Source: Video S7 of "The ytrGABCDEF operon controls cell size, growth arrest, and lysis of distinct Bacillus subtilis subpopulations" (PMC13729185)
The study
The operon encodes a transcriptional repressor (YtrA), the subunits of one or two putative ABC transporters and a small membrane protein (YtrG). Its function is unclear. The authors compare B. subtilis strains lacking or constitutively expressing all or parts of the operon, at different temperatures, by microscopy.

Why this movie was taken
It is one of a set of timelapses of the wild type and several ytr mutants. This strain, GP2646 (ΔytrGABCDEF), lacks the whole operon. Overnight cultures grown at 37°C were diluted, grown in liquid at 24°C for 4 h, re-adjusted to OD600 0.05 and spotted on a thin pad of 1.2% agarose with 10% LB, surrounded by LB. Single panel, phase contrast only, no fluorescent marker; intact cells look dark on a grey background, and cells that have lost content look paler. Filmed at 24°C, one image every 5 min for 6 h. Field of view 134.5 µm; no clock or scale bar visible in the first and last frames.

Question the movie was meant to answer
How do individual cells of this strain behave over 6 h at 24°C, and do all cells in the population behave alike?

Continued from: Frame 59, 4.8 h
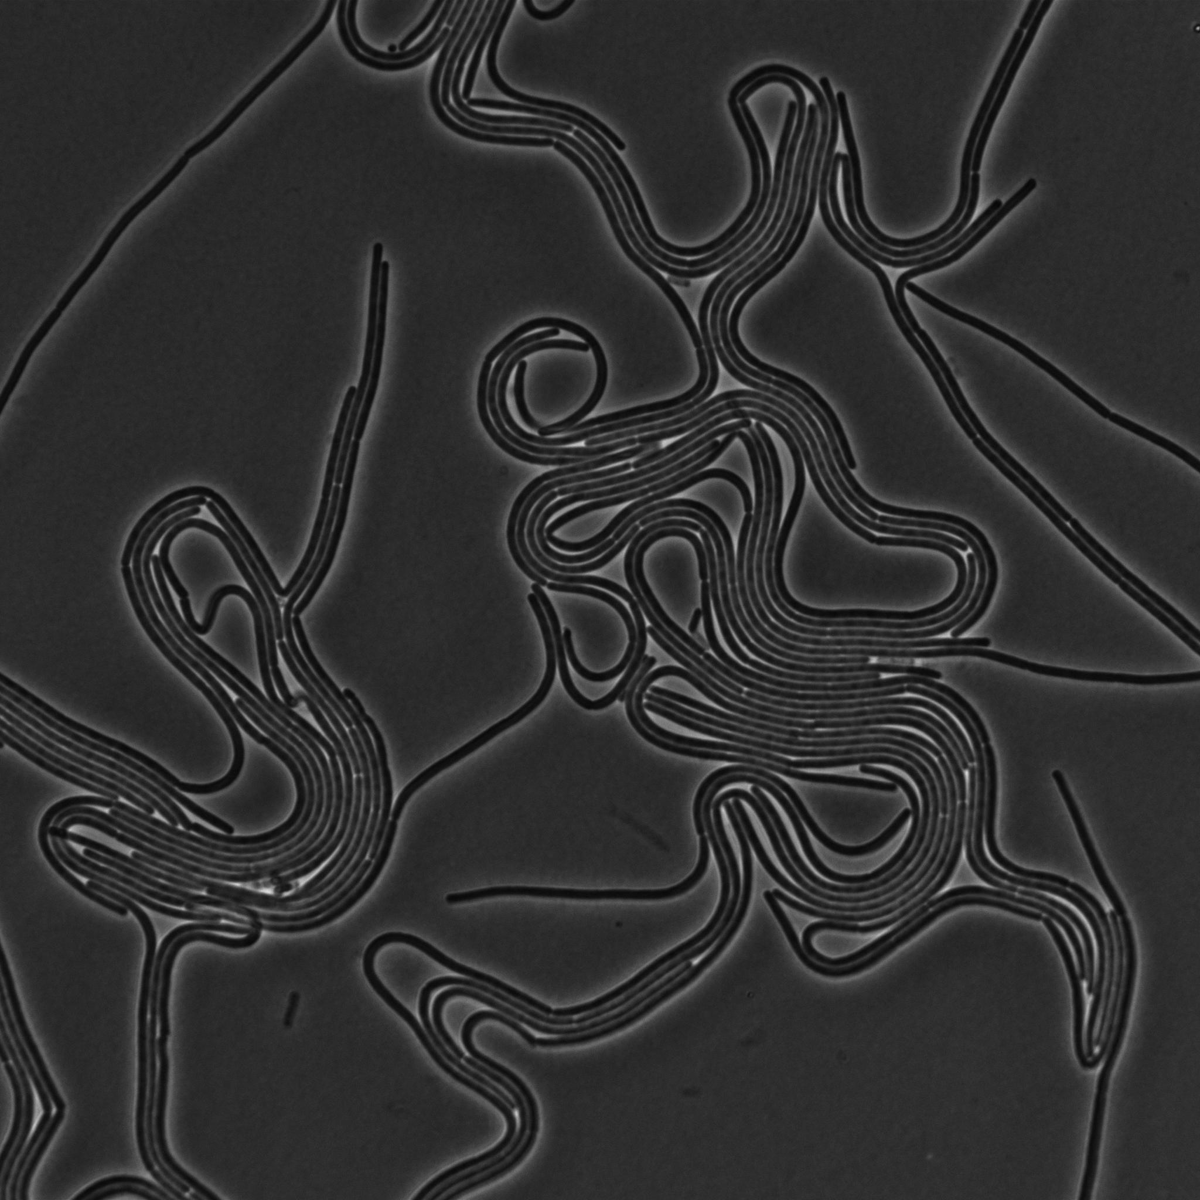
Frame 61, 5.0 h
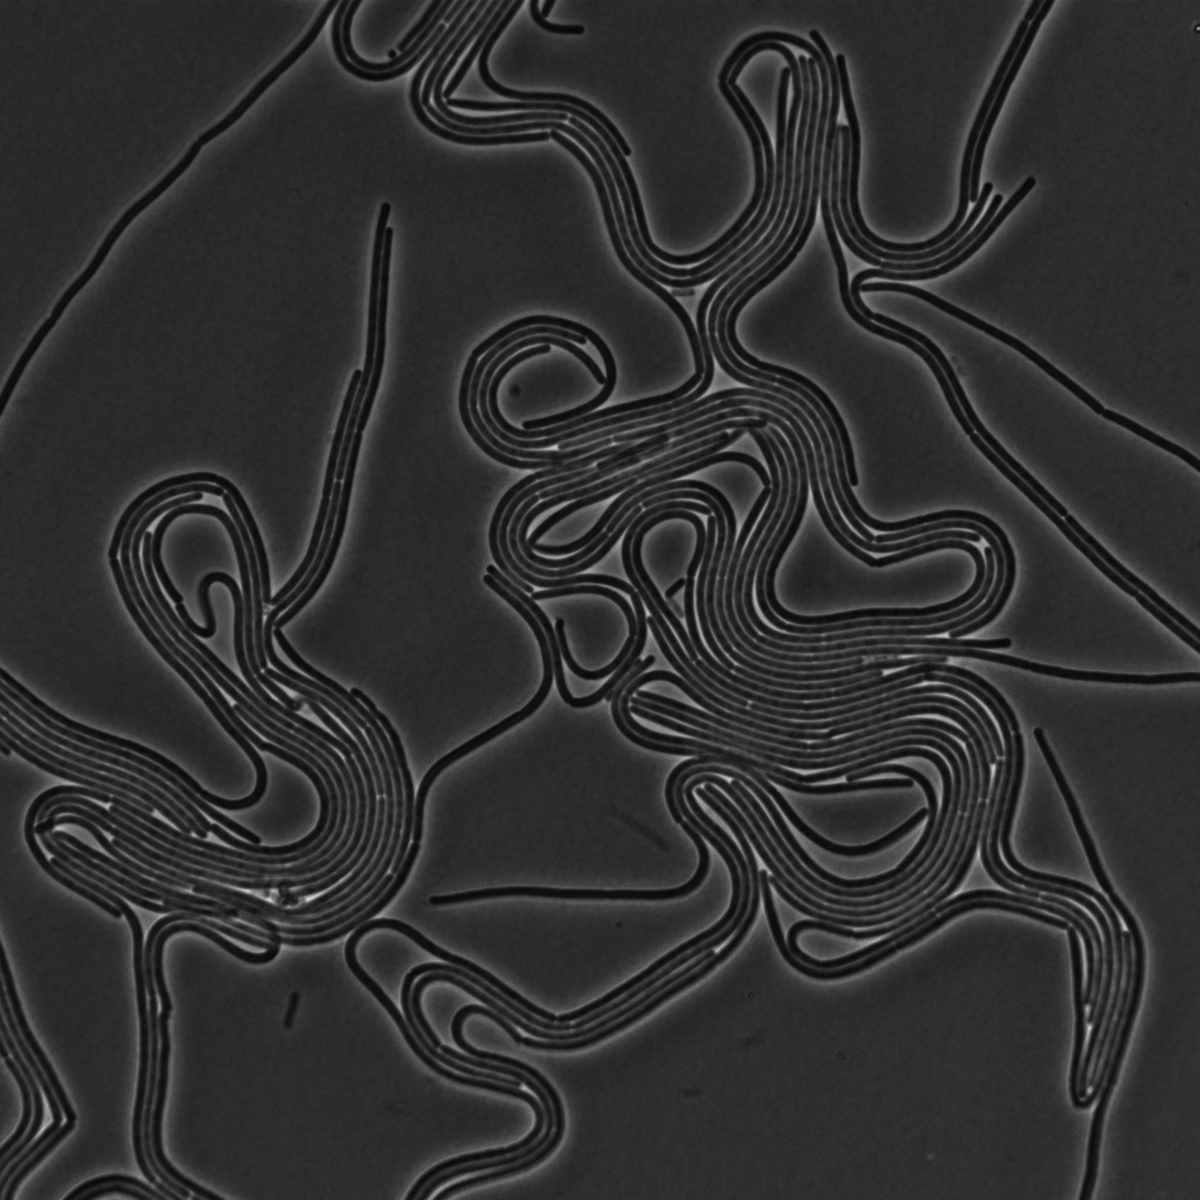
The growers keep elongating, and the septal links that have given way now let compressed chains rearrange. At the neck of the small loop left of the central bundle, one pole slides about 5 µm past its old partner and pokes out into open agarose. In the large right-hand loop, the inner bend also splits into two offset ends. Where ends stay held, growth bends chains instead: at the upper right, the branching bend pulls away from the arc it lay against, mostly after 4.9 h, and the long diagonal chain below folds into an S. This again suggests weak side-by-side attachment.

The lower hairpin grows into contact with the left cluster, so another pair of colonies now press together. Below the curl, irregular dark patches replace pale gaps between strands from about 4.9 h; probably cells here too are being forced over or under neighbours, as in the left cluster, where overlapping segments persist. Escape from the single layer therefore begins in more than one bundle.

The trapped short cell rotates but stays dark, the isolated short rod remains stalled, and no further growing cell visibly lyses.

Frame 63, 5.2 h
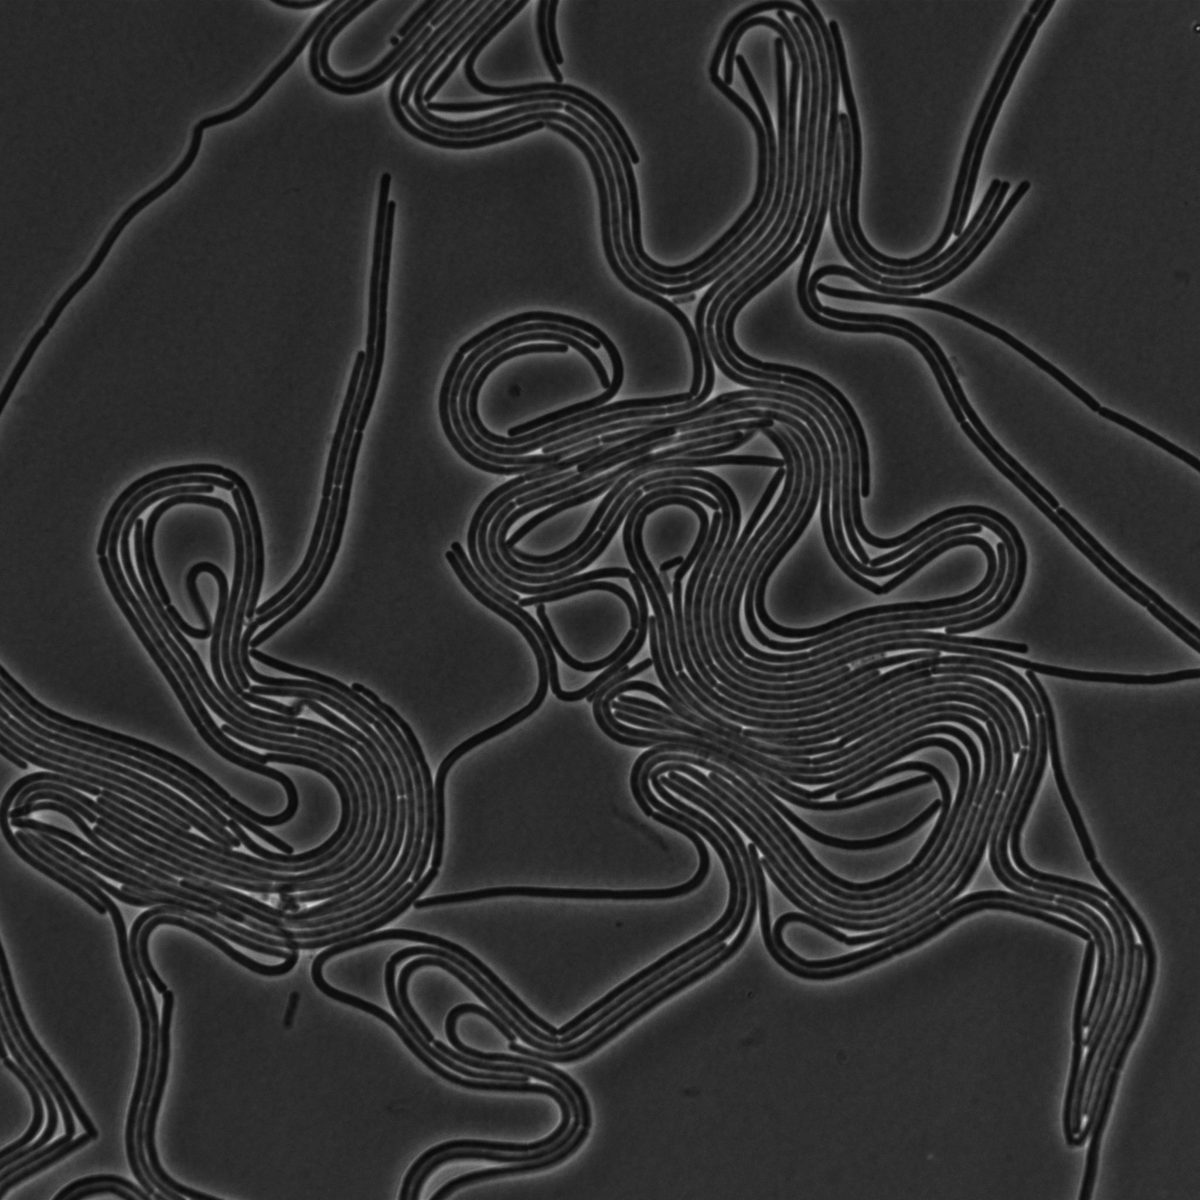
The growers keep lengthening without paling, and crowded cells are now probably leaving the single layer in a third place. At the left edge of the central bundle, between the narrow hairpin and the fold below, the parallel strands give way to a blurred, crossing pattern that spreads over 10 minutes; dark segments still overlie others below the curl and along the lower edge of the left cluster. Cells probably ride over neighbours where in-plane bending no longer absorbs new length.

Elsewhere bending and link failure continue. An arched strand inside the central bundle becomes a sharp corner, and the tall hairpin's tip splits into separate ends, so more septa have probably hinged or parted. The long upper-left chain kinks abruptly at one joint, and the upper-right fold closes into a hairpin under the bundle above.

Contacts also increase: the lone diagonal tip advances about 6 µm to the central bundle, while the left cluster swells onto an almost stationary chain tip. The trapped short cell stays dark, and the isolated short rod is stalled and dimmer than at the start; no further growing cell visibly lyses.

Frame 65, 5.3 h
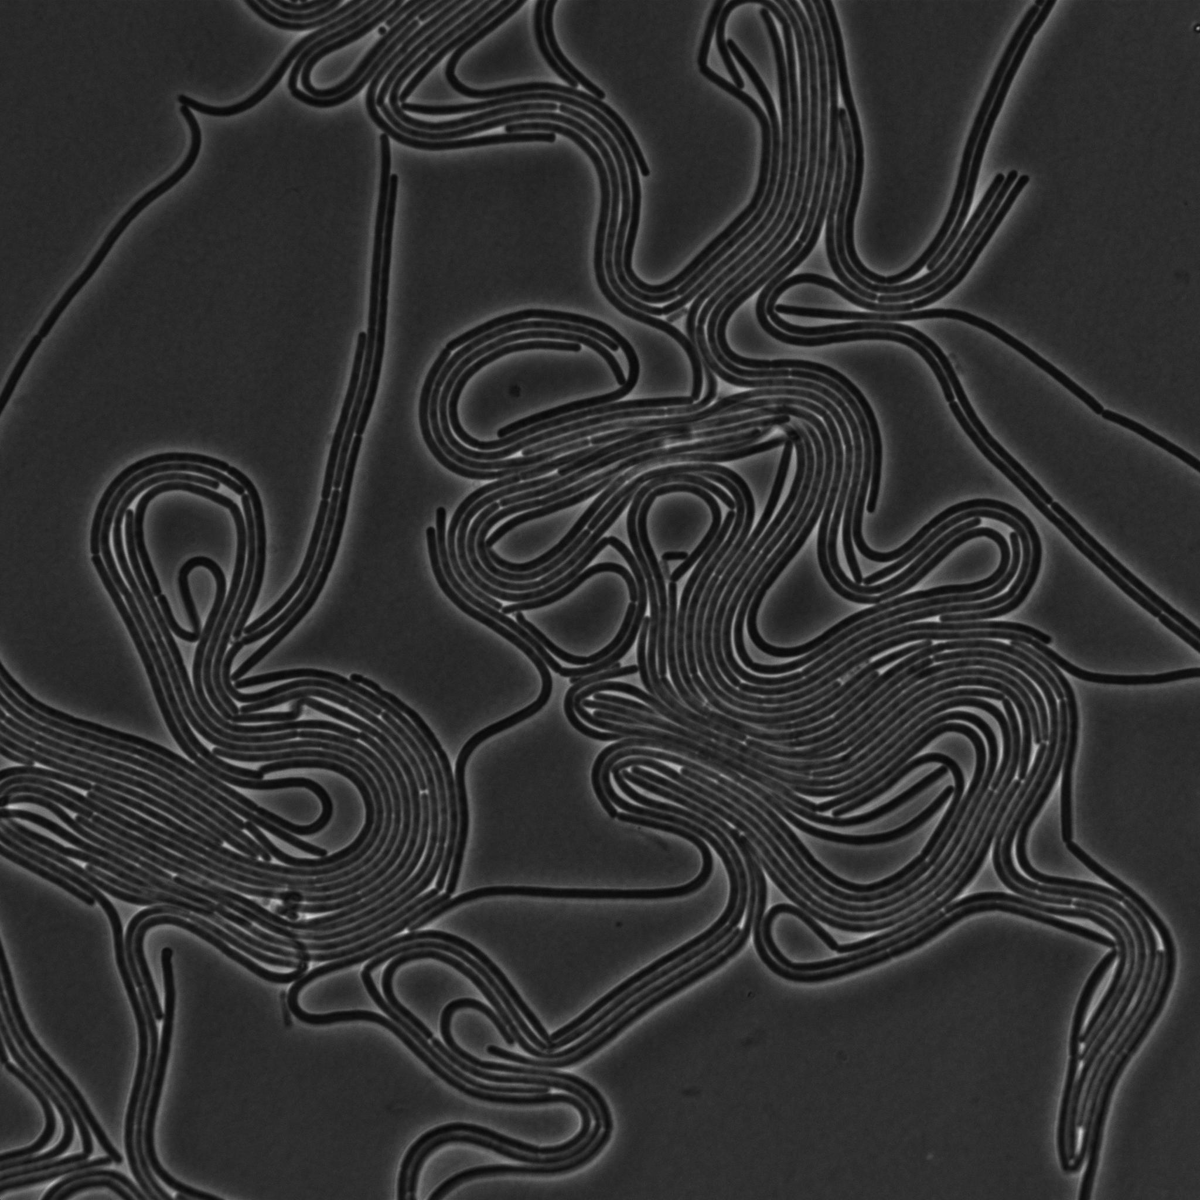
The growers keep elongating without paling, and open agarose is running out, so growth now brings lineages together. The left cluster's vertical chain grows about 4 µm until its tip reaches the upper bundle. The lower hairpin bulges onto the isolated short rod, turns it and pushes it aside. At 5.3 h the whole rod lies along the hairpin, unelongated but thinner and paler, so it has probably lost content as the growing chain pressed on it; the neighbour's halo makes this less certain.

Compression also keeps working on the joints. The upper-left chain's kink sharpens into an acute spike with its poles still together, as a partly cut septum would allow. The V-shaped corner on the right of the central bundle has instead become a smooth outer bend with a free pole inside, so that link probably parted.

In the central bundle, the corner strand is pressed up against its neighbours, with blur at its apex suggesting local lifting. The older crossing zone persists while its folds still push about 3–4 µm outward, so any escape from the layer relieves compression only partly. The trapped short cell rotates but stays dark, and no further growing cell visibly lyses.

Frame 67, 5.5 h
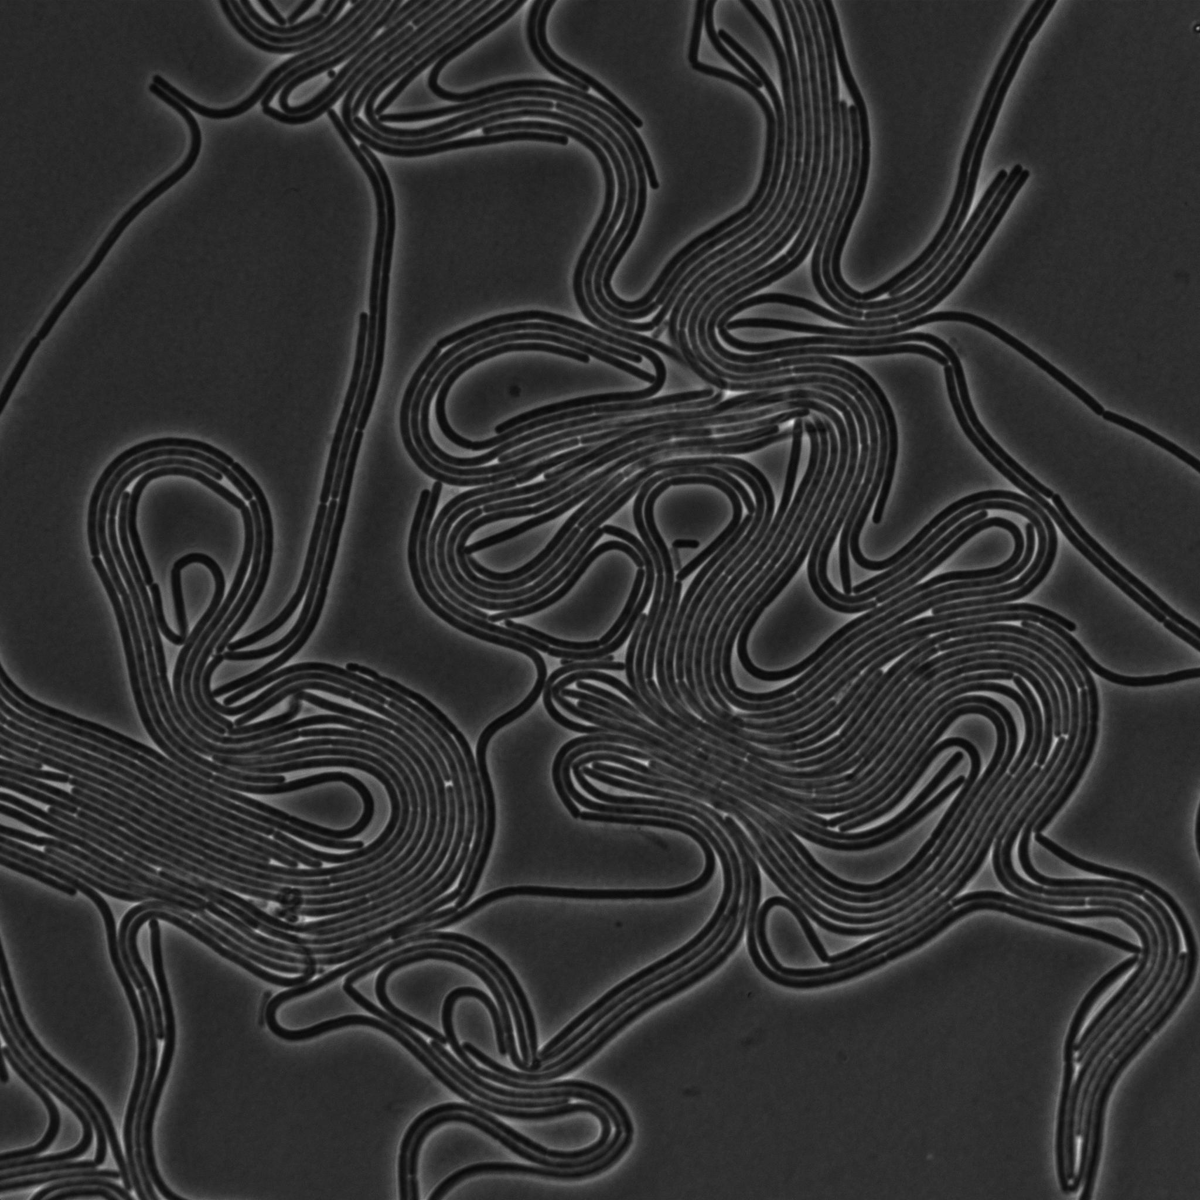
The growers keep elongating without paling, and confinement increasingly forces cells out of the single layer. In the central bundle, the crossing zone at the left edge darkens and spreads inward over 10 minutes, consistent with more cells overlapping. The neighbouring folds still push about 3–4 µm outward, so much of the new length stays in the plane.

Other ends are steered by contact. The left cluster's vertical chain reaches the upper bundle, and its tip turns and slides along it for several micrometres. The paired tips left of the central bundle grow up against the loop above, while the right-hand curl bulges onto the diagonal chain. The bundle's outer bend also flattens the once-separate outer strand against itself.

The upper-left spike lengthens as its flanking cells fold side by side, whereas the pressed corner strand now shows offset ends, so its septal link probably parted. The trapped short cell stays dark and stalled; no growing cell visibly lyses.

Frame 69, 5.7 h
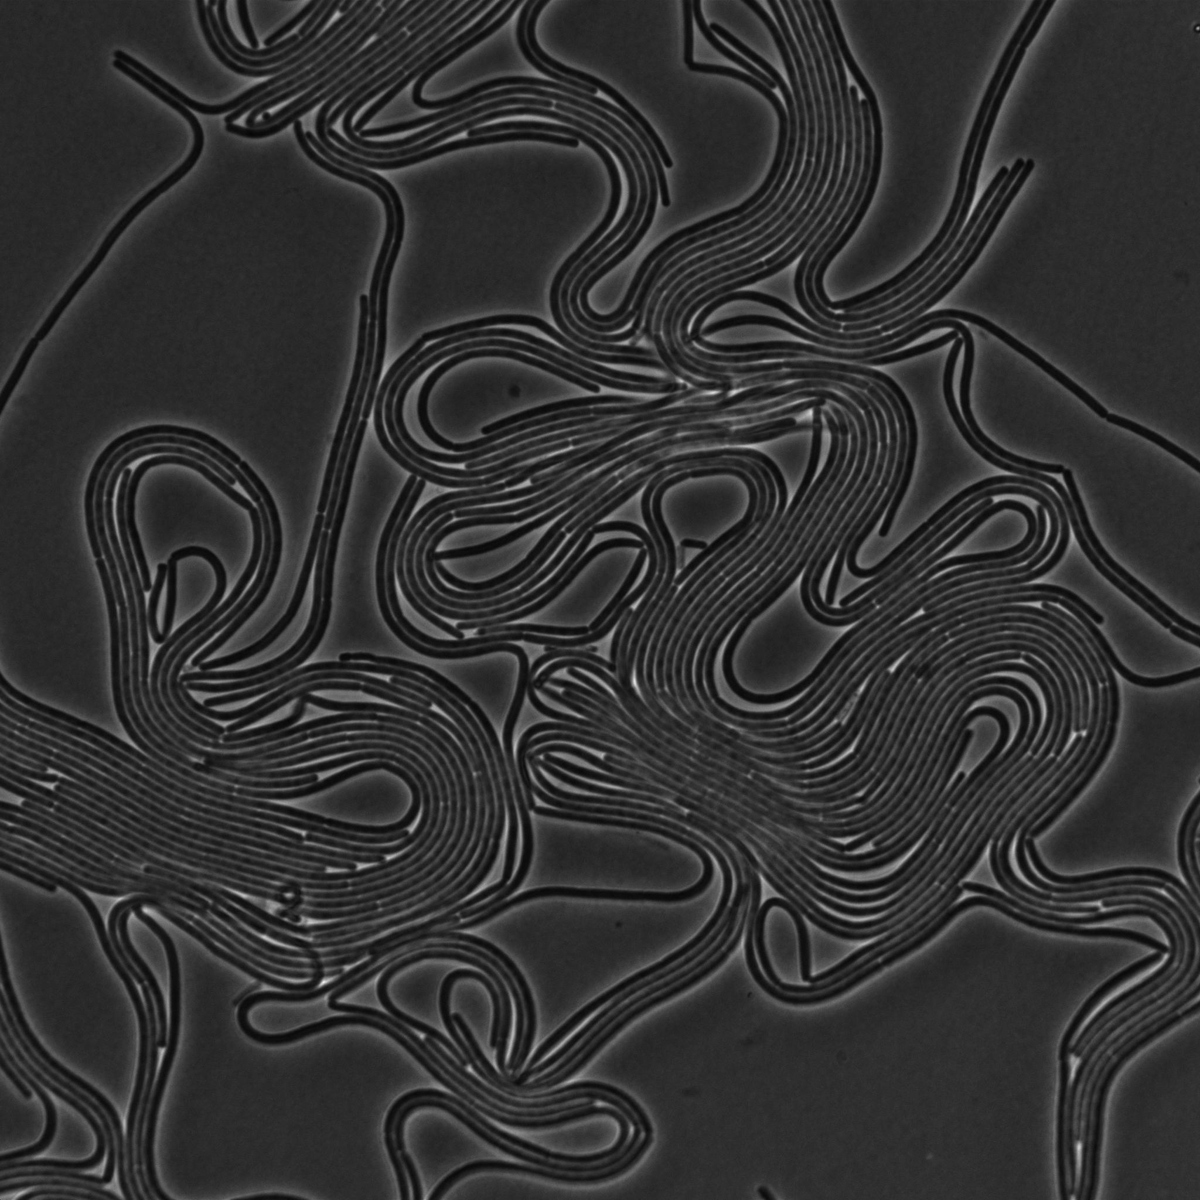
The growers keep elongating without paling, and the open lane between the central bundle and the left cluster has nearly closed. The bundle's left folds advance about 4 µm while the cluster's rounded edge swells toward them, pressing the curved linking chain into an almost straight strand between the two. Overlap also keeps increasing: the crossing zone spreads deeper into the bundle, and the pocket in its right-hand fold fills with strands. Cells are probably using both spare plane and the layer above or below.

Joints continue to fail or hinge. Inside the upper-left loop, the tip of the inner fold first narrows, then by 5.7 h appears as separate ends, so its septal link has probably parted. On the right-hand chain, a rounded bend sharpens into a spike, and the growing curl pushes the next joint into a corner. The upper-left spike lengthens about 5 µm.

The trapped short cell stays dark and unelongated as strands close onto it. No growing cell visibly lyses.

